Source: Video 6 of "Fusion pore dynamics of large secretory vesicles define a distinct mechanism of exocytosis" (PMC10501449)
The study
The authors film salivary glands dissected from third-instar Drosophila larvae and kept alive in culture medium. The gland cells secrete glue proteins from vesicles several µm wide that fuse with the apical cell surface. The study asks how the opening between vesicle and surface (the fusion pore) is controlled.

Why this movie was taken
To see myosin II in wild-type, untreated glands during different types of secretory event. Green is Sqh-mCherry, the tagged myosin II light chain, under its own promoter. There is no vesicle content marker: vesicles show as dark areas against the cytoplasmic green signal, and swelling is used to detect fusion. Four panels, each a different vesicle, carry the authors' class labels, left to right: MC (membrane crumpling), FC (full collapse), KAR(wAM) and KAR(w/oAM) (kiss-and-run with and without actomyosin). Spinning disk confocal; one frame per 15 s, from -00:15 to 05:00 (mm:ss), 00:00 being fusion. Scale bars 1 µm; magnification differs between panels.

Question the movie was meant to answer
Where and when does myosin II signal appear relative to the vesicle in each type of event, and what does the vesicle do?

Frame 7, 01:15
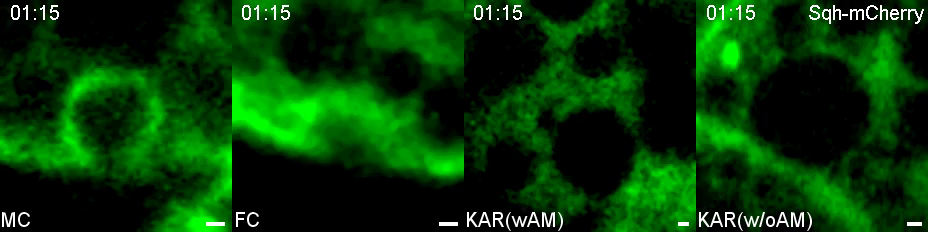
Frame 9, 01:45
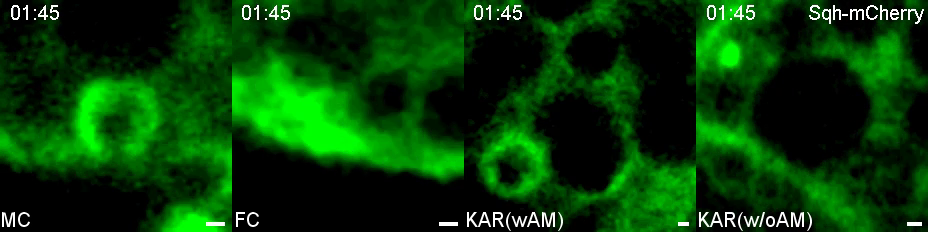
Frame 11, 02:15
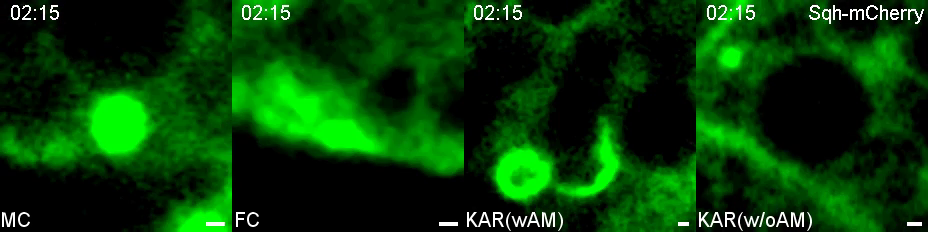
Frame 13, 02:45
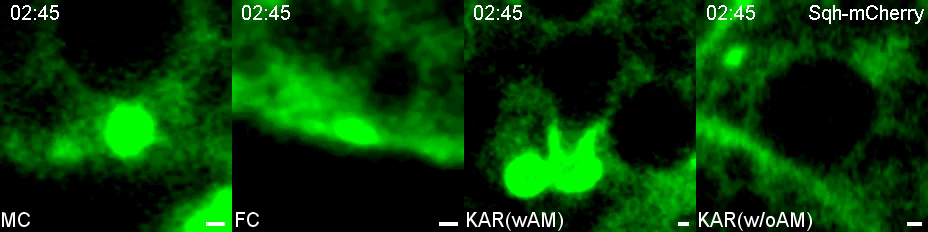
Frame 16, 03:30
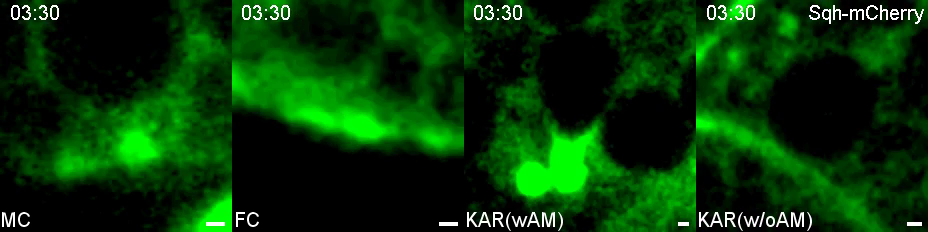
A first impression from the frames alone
A partial myosin cup contracts while a compartment as wide as the original vesicle appears beyond it, possibly by transfer of contents into an adjoining vesicle. Seen: an arc appears on one side at 01:45 and grows into a cup. The dark space stretches away from it, and the strip of cytoplasm before the next small vesicle is lost by 02:15. A round, uncoated space nearly 8 µm wide then remains while the cup closes. Inference: with the pore shut or tight, contraction could drive viscous glue backward, either into an uncoated bulge of the same vesicle or through a vesicle-to-vesicle connection. The second route would turn an exocytic event into inward compound fusion. Overlap in depth, or an unfused vesicle moving in, is still possible.

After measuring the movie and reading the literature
Contracting myosin squeezes a vesicle back into cell
In one filmed fly gland event, a fused glue vesicle stretches out of the open side of a contracting myosin cup and rounds up deeper in the cell, which the source paper already outlines and calls kiss-and-run; whether it also merged with a small neighbouring vesicle cannot be told.

A glue vesicle fused with the gland cell surface normally gathers an actomyosin shell that crumples it and drives its contents out. Both crumpling events in Video 1 do this. The one KAR(wAM) vesicle of Video 6 goes the other way.

What is untested comes first. No movie opened marks the vesicle membrane, so continuity between compartments cannot be proved. Whether the pore is shut, and whether pressure moves the vesicle, are inferences. The test that seemed to favour merger with a small neighbour failed its control.

What is seen is sound. Myosin appears on one side at 01:45 and becomes a cup. The dark space stretches away from it, travels about 7 µm inward and re-rounds at similar or slightly larger size. The compartment is as wide as the original vesicle because, most simply, it is the original vesicle.

Two of two KAR(wAM) events in other movies show glue leaving the shell on its far side. Video 2 is clear: the bulge emerges where the actin shell is weakest and grows as the shelled part shrinks. Volume is only roughly kept, having fallen by up to 29% by the frame in which the bulge appears, so some release is not excluded. That gland was drug-treated. Video 3 is untidy: its bulge is later coated and shrinks while a neighbour enlarges. The first reader's uncoated-bulge route is therefore well supported, in few events.

The other route, transfer into a neighbour, remains undecided. The strip between the vesicle and the small vesicle fades from 85 to 1 grey level in 45 seconds. But in the same panel other dark profiles have barriers of 0.2-5, including one pair that visibly stays apart. The small vesicle was also growing beforehand, as if drifting in depth, and the area gain is within error. Overlap in depth is more likely than fusion.

The source paper already reports the result. Figure 3D outlines this same event as one deformed and displaced vesicle with a hourglass cartoon, and all eight KAR(wAM) still series I viewed, in several genotypes, carry the same outlines. The Methods define the class by squeezing that displaces the vesicle. A reviewer proposed the two-vesicle reading and the authors kept displacement. Earlier work saw vesicle-to-vesicle fusion here only when actin was disrupted by drugs.

Left over is one question from one event: did the small vesicle merge? A membrane marker and fast z-stacks would answer it. I commit to ordinary kiss-and-run with actomyosin as the authors define it.

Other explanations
(1) V also fuses with the small vesicle U (inward compound fusion), as an addition to the main explanation: about 0.2, lowered from 0.35. For, 1 event: barrier lost from frame 11 and not regained; U's upper edge becomes that of the merged space; area rises from 43-46 to about 50-53 µm² in frames 15-20. Against: the barrier test gives equally low values for other dark profiles; area falls back to 47-48 in frames 21-22 and varies with threshold; U was already growing. (2) U is covered or pushed aside in depth: about 0.7. (3) An unrelated full-sized vesicle enters the plane as V leaves it: about 0.08; vesicles do enter view in this movie, and V touches U's profile from frame 11, so identity afterwards rests on continuity. (4) All contents pass into a separate pre-existing vesicle: about 0.1; V stretches before touching U, but Video 3 leaves it open there. (5) Display artefact: below 0.03.

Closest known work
PMC10501449 (source paper; passages, Methods and figures opened): same event, same mechanism; only the fate of the small vesicle is left undiscussed in what was read. PMC4686765 (passages opened): with latrunculin or cytochalasin, fused fly glue vesicles enlarge and undergo compound fusion; none seen in untreated glands, and actin is proposed as a barrier. It bears on the merger idea; no backward extrusion in the passages read. PMC10038153, PMC4359923 and PMC7348895: search openings only, not opened. Left as new: nothing shown; one open question (did the small vesicle merge?) from one event.

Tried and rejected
Barrier loss as evidence of fusion: failed its control. My first control pairs (7-36 and 15-67) were too few and made the test look specific. Area balance: cannot separate merger from overlap. Thresholding alone leaked; watershed still joins V and U in frame 11. Polar myosin on the left is contaminated by a neighbour; the MC-panel lumen minimum hit the crop edge, so there is no measured MC control. Video 3 volumes not totalled: unstable splits.

